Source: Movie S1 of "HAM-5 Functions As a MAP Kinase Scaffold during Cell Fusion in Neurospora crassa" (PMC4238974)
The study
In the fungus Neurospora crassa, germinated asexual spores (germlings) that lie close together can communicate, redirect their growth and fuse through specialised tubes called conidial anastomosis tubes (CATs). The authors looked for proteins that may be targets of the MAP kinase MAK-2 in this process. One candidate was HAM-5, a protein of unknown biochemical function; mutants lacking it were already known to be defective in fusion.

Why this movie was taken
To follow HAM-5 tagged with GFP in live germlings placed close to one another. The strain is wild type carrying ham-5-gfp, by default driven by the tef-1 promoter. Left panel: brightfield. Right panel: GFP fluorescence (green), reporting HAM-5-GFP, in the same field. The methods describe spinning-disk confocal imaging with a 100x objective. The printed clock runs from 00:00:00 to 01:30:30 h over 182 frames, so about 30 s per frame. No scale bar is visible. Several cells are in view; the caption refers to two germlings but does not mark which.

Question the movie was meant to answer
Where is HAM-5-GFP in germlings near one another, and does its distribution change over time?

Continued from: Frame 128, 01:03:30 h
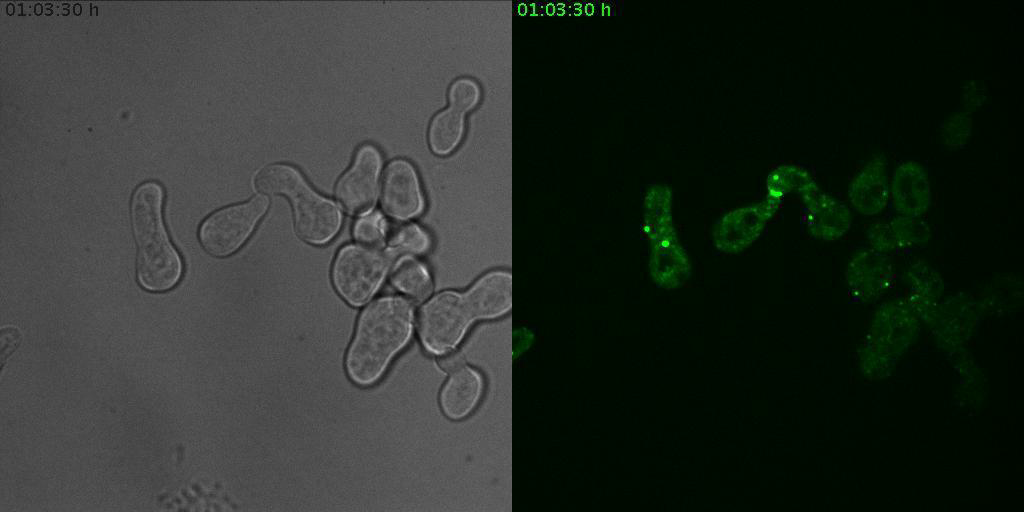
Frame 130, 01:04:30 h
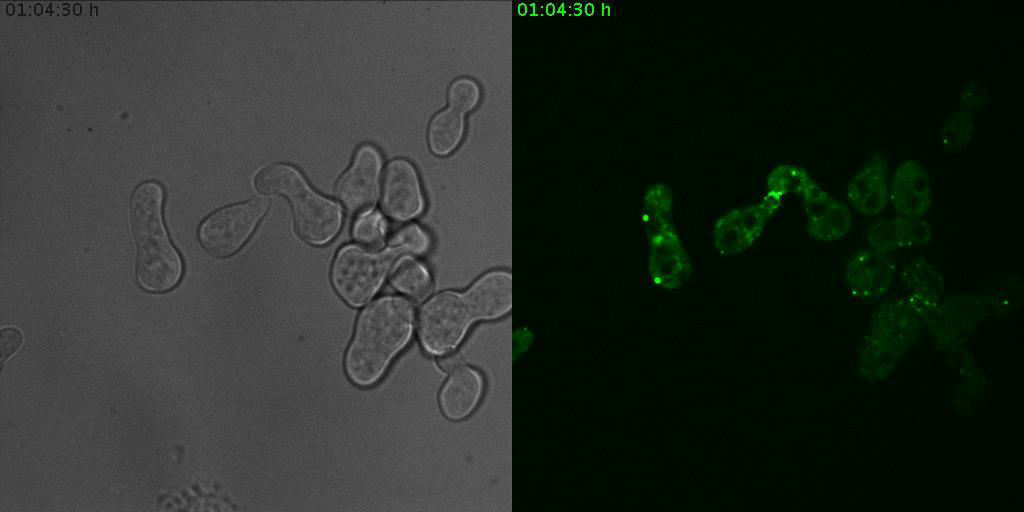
The handover back to the tapered germling appears to be starting. Its HAM-5, mostly diffuse at 01:03:30, gathers into many small puncta along the body edge and neck by 01:04:00, and these remain at 01:04:30. Over the same minute the band at the contact turns from a smooth bar into an irregular, granular line with small puncta reaching into the tapered neck. The bent germling also loses its basal edge focus and becomes largely diffuse away from the tip. Breakup about five minutes after loading began matches earlier pulses and suggests that inhibition is overtaking recruitment there while the tapered cell re-enters assembly. The contact puncta could already belong to either cell, and no full tapered cap has formed.

Small HAM-5 puncta also cluster where the lower germling meets its neighbours, possibly a new loading phase. The isolated germling keeps its side focus, while its waist focus fades and a basal one appears. Brightfield focus shifts by 01:04:30, so single spots are less certain.

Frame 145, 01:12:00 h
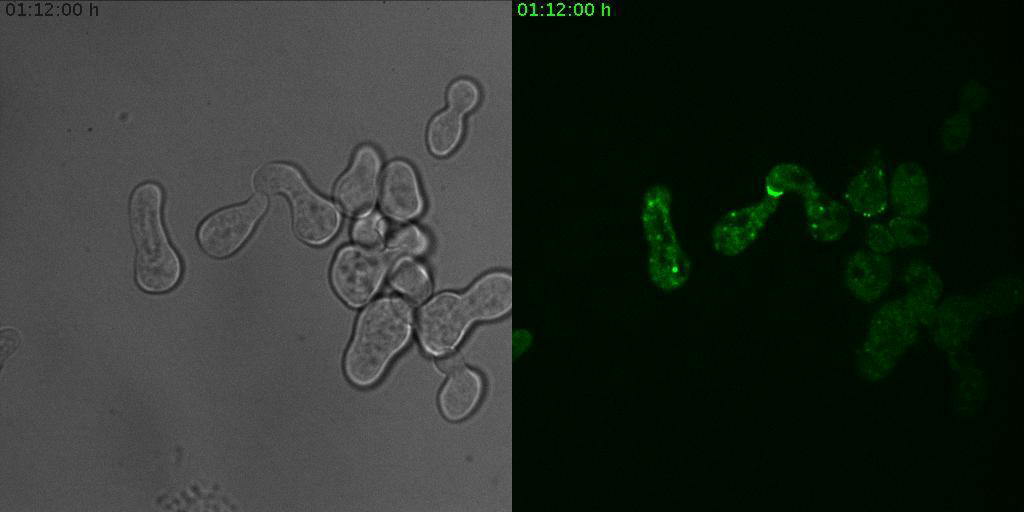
The touching pair has completed another exchange, which confirms the handover suspected at 01:04:30. By 01:06:00 HAM-5 forms a small cap at the tapered germling's tip, with many body puncta, while the bent germling is diffuse. The cap persists at 01:07:00, then the contact signal compacts and the tapered puncta thin out by 01:08:00. The bent cell reloads from about 01:09:00, with a strong crescent by 01:09:30 and basal puncta by 01:11:00. This is about 10 minutes after its last loading began, against 11–13 earlier, too small a difference from one pulse to call quickening. The tapered cell is already regaining puncta at 01:12:00 while the bent crescent remains intact, so the cells' assembled phases overlap. No opening is visible.

The lower germling's contact puncta persist to about 01:08:00, then largely fade, ending that pulse. An upper clustered cell gains edge puncta as the bent cell loads. The isolated germling's large foci often lie inside the cell outline, so they may be mobile aggregates rather than cortical clusters; finer puncta increase by 01:12:00.

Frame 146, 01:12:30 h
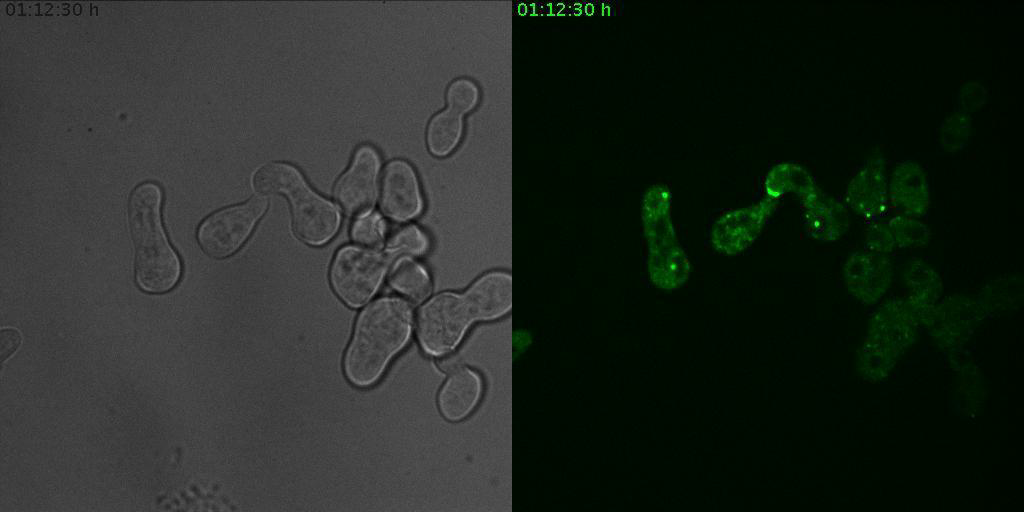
The bent germling is still in its assembled phase, and its tapered partner has joined it. HAM-5 keeps a bright crescent at the contact; it looks slightly thinner and more compact than at 01:12:00, with a fainter arc along the side of the bent tip, but the focus shifted between these frames, so this is not good evidence that the pulse is waning. The tapered germling stays in its assembly phase, with HAM-5 in many fine puncta through the body and neck but no clear cap. The overlap seen at 01:12:00 therefore continues, about three minutes after the bent crescent became strong, and the cells touch too closely to say who owns every part of the contact signal.

The bent cell's base also gains one bright focus, while the upper clustered cell exchanges many small edge puncta for a few brighter ones along its lower edge. The isolated germling gains a strong tip focus and keeps its basal one. Small HAM-5 clusters could be merging, but a 30-second change in single foci may partly reflect a new optical section. No opening is visible between the pair.

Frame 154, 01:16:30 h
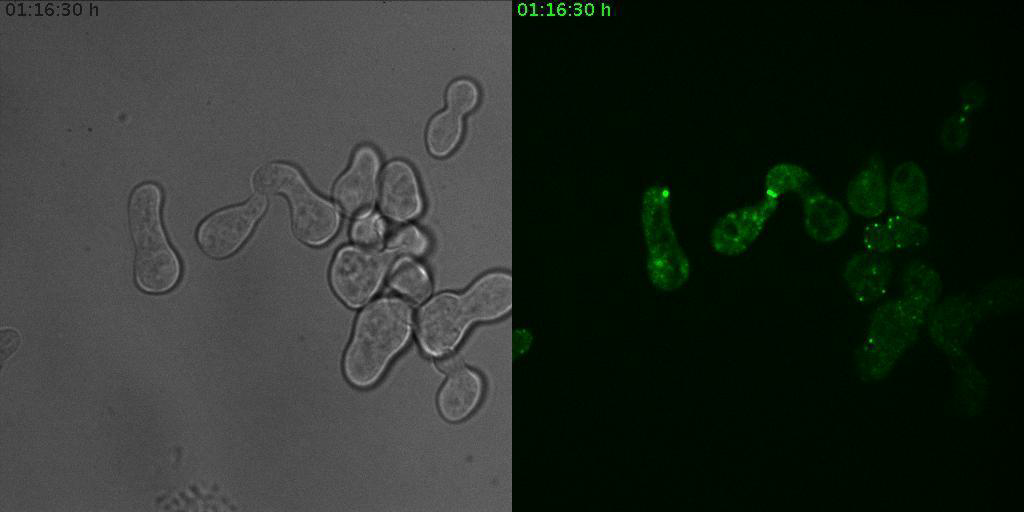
The pair's turn-taking at the contact has not gone through as before. Earlier, each handover moved HAM-5 from the bent tip to a cap on the tapered tip; this time it stays at the bent side of the junction as a thick bar until about 01:16:00, only then shrinking to a compact spot. The tapered germling's puncta sharpen around 01:14:00–01:15:00 and extend up its neck to the contact by 01:16:00, before becoming fewer by 01:16:30, yet no cap forms at its tip. The contact has now been loaded for about seven minutes without changing sides, longer than the earlier bent-tip pulses. Both membranes may be recruiting HAM-5 at once, or the bent cell's inhibition may be delayed; ownership of the bar is unresolved. The bent cell's basal foci fade by about 01:14:30, with one bright body focus again at 01:15:30. No opening is visible.

In the cluster, the upper cell loses its edge puncta by 01:14:00 as two small cells just below gain theirs, and the rounded cell beneath peaks near 01:15:00. This order could reflect signalling between touching cells, but independent cycles could produce it by chance. The isolated germling's large foci again change position within 30–60 seconds, fitting mobile aggregates or movement through the optical section.

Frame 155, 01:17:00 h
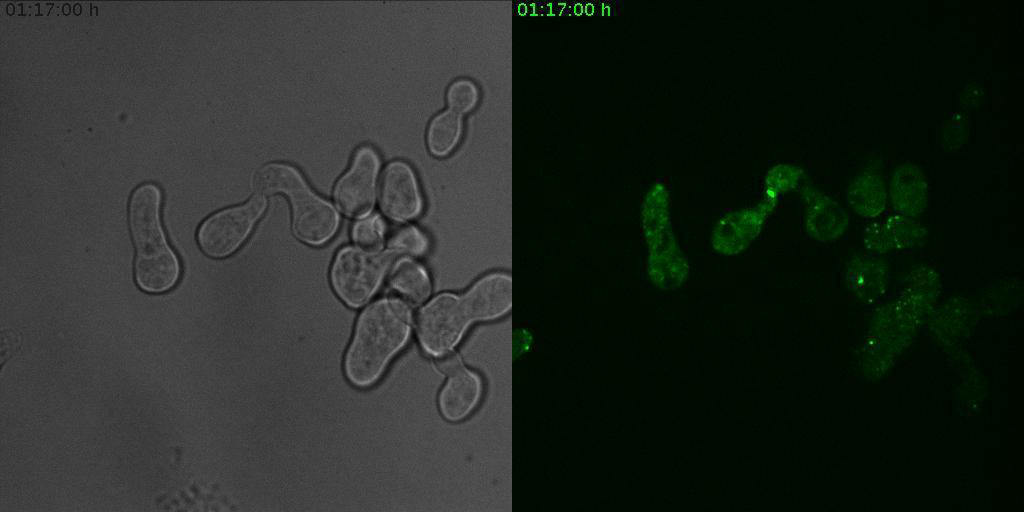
The tapered germling is probably leaving its assembled phase, while the contact stays loaded. Its HAM-5 puncta, already fewer at 01:16:30, are mostly gone by 01:17:00, leaving diffuse cytoplasm around a sharply excluded round compartment, one edge focus and a few puncta in the neck. The compact contact spot persists, and the bent germling is still largely diffuse, with slight granularity at its tip but no crescent. The next handover is therefore not yet visible, nor is any opening.

The lower clustered germling gains many fine puncta toward its upper end, where it meets its neighbours. This comes about 12 minutes after the puncta seen at 01:04:30, so it may be starting another pulse.

The isolated germling's large tip focus gives way to smaller puncta along its tube, and the rounded clustered cell swaps edge puncta for one bright inner focus. The brightfield focus shifted too, so these single foci may reflect a new optical section rather than clusters splitting or merging.

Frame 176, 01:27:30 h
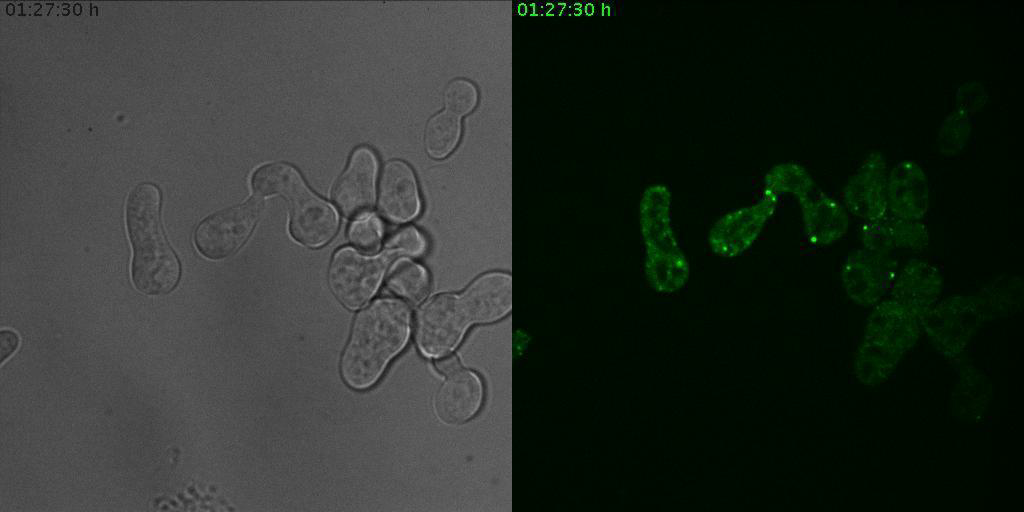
The touching pair's alternation has broken down. The bent germling's next crescent was due around 01:19–01:22, but the contact spot is gone by 01:19:00, the first time the site has emptied since 00:46:30, and no crescent replaces it. HAM-5 instead turns granular in the tapered cell by 01:19:30, and small puncta gather at the contact from 01:21:30. They settle at the sides of the neck, with diffuse HAM-5 between them. By 01:24:00–01:26:00 both cells carry body puncta, including bright basal foci in the bent cell, and the contact puncta last through 01:27:30. Where the pair's puncta used to rise in turn, they now rise together.

Such shared timing would follow from cytoplasmic mixing: in other Neurospora work the fusion protein EOP-1 changes from antiphase before fusion to synchrony after it (PMC13075794). But the isolated germling and nearby small and rounded cells are also punctate at 01:24:00–01:26:00, so the coincidence is not special to the pair. Diffuse HAM-5 also stays about 1.5 times brighter in the tapered body than in the bent one, and no pore is resolved. Loss of coupling remains possible.

Field-wide damage seems unlikely because the cluster keeps cycling. The upper cell forms a crescent against its small neighbours by 01:18:00, which fragments by 01:22:00, while the lower germling's pulse peaks near 01:19:00–01:21:00 and is diffuse by 01:26:00.

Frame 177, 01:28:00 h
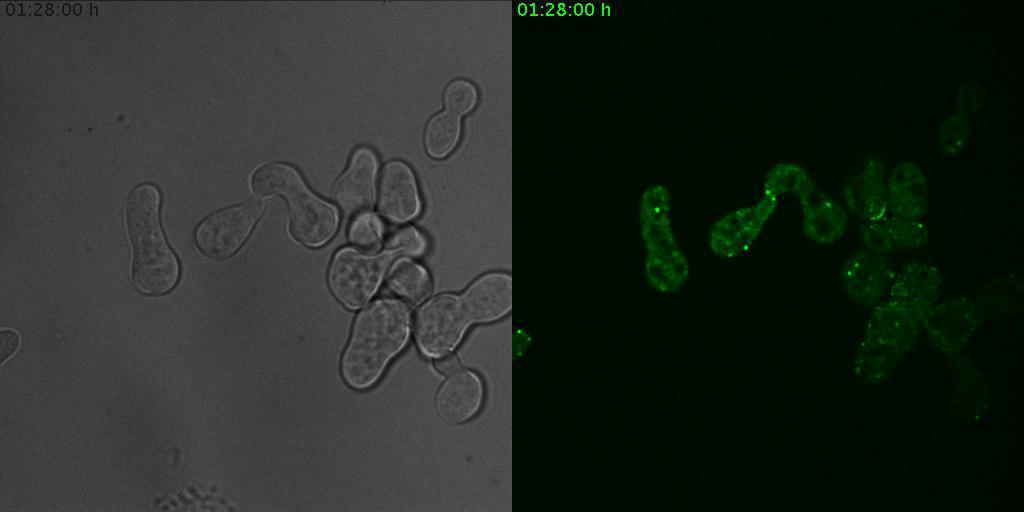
Neighbouring cells in the cluster appear to be re-entering HAM-5 assembly. The lower germling, diffuse at 01:26:00 and still mostly so at 01:27:30, now carries many small puncta, about 11 minutes after its pulse began at 01:17:00. A short bright arc also returns where the upper cell meets its small neighbour, about nine minutes after that cell's last crescent. These intervals fit continuing cycles. However, the brightfield focus shifted, so a new optical section could have revealed some of this signal, and the arc's owner is uncertain.

In the touching pair, HAM-5 leaves the bent germling's bright basal foci, and its body becomes mainly diffuse and finely granular, while the tapered cell keeps neck and edge puncta and the contact keeps a small cluster. The two cells therefore look less alike than at 01:24:00–01:26:00, which slightly weakens cytoplasmic mixing as the explanation for their shared state. One focus-affected step cannot show that alternation has resumed, and no pore is visible.

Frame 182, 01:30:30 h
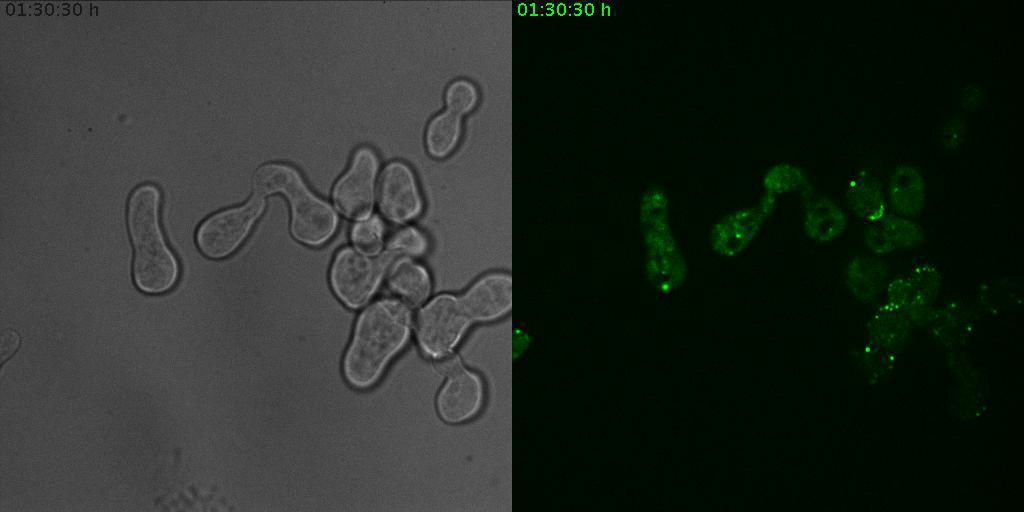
HAM-5 leaves the touching pair's contact while the cluster keeps cycling. The pair's contact puncta are gone by about 01:29:00 and no crescent replaces them. Both cells are then mostly diffuse and finely granular with only transient foci, so the divergence noted at 01:28:00 was not the return of alternation. Loss of contact recruitment and a shared state are what completed fusion would produce, but uncoupling or a quiet phase remains possible: diffuse HAM-5 has not evened out between the two cell bodies, and no pore or cytoplasmic flow is visible.

The lower germling's suspected pulse is real: bright edge foci multiply by 01:29:00, and HAM-5 lines its contacts with neighbours by 01:30:30. The upper cell's crescent also persists throughout, while the rounded cell between them becomes diffuse. Assembly therefore remains cell-specific, despite a final focus shift that makes single foci uncertain.

Overall, HAM-5 is recruited repeatedly to facing tips and contacts. The pair takes turns in near-antiphase until the bent tip's last loading at about 01:09:00; the contact then stays loaded without changing sides, empties by 01:19:00, and refills only briefly. HAM-5 probably acts there as part of MAK-2 signalling complexes; MAK-2 itself is not shown here.

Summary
Neurospora germlings seeking a fusion partner must both send and sense signals. In this movie HAM-5 switches, over minutes, between a diffuse cytoplasmic pool and puncta or tip crescents. In the facing pair, the bent germling carries a crescent at 00:00:00, its tapered partner loads by 00:03:00, and the two then run in near-antiphase while growing together. Bent-tip loading recurs near 00:12:30, 00:24:00, 00:36:30, 00:47:30, 00:59:00 and 01:09:00, roughly every 10–13 minutes, and handovers often overlap. The gap, about half a germling width at first, is almost closed by 00:21:00, and the exchange continues through apparent contact. From 00:47:00 the contact stays loaded, with HAM-5 shifting from side to side. After 01:09:00 it no longer shifts; the contact empties by 01:19:00, refills with puncta from 01:21:30, and is clear by 01:29:00 while clustered cells keep cycling. Completed fusion could explain this, but no pore is visible and diffuse HAM-5 does not even out between the cells. Self-activating assembly with delayed inhibition, coupled between partners, probably drives the rhythm. Other work identifies HAM-5 as a scaffold of the MAK-2 pathway (PMC4239118), but MAK-2 is not shown here.

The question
HAM-5 is found in the cytoplasm, in puncta through the cell body and at its edge, and in crescents at facing tips and cell contacts. Its distribution does change, repeatedly, and the facing germlings recruit it in turn. The movie answers both parts clearly for this pair. At 00:44:00 the tapered cell is punctate and the bent one diffuse; at 01:01:00 the bent tip carries a bright band and its partner is mostly diffuse; at 01:06:00 the cap is on the tapered tip; at 01:30:30 neither tip is loaded. Ownership of contact spots is sometimes uncertain, and repeated focus drift affects crescent texture and single foci. Whether the recruitment serves signalling or depends on MAK-2 is not answered.

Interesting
1. The elongated germling without a touching partner also pulses, about every 10–11 minutes for the first 40, and can polarise HAM-5, as at tip and base at 00:23:00. Later, large mobile foci persist and the pulses blur. An intrinsic oscillator is possible, but confidence is low: it lies under one cell width from the tapered germling, and other work found a cell-autonomous rhythm for EOP-1 but not for other fusion proteins such as SO (PMC13075794). Test: image truly solitary germlings in dilute culture or flow.

2. Body puncta often accompany or follow tip loading, so the assembly cycle may switch the whole cell, with partner cues concentrating it at the tip. Confidence is moderate; strong tef-1 expression could promote clustering. The full cycle here, about 12 minutes, is also slower than the roughly 8 minutes reported for EOP-1 (PMC13075794). Test: express HAM-5-GFP from its native promoter, image MAK-2 alongside it in full z-stacks, and acutely inhibit an analogue-sensitive MAK-2.

3. Alternation outlasts apparent contact by about 45 minutes, then gives way to a contact that stays loaded and finally clears. It may coordinate wall breakdown and stop when cytoplasms join. In another movie of this study, cytoplasmic mixing is followed within about five minutes by loss of HAM-5 from the contact, with puncta in both partners. Persistence is well supported here, fusion as the stop signal only weakly, since non-touching cells were also punctate when the pair fell into step. Test: photoactivate a cytoplasmic marker in one partner, and compare fusion-blocked pairs.

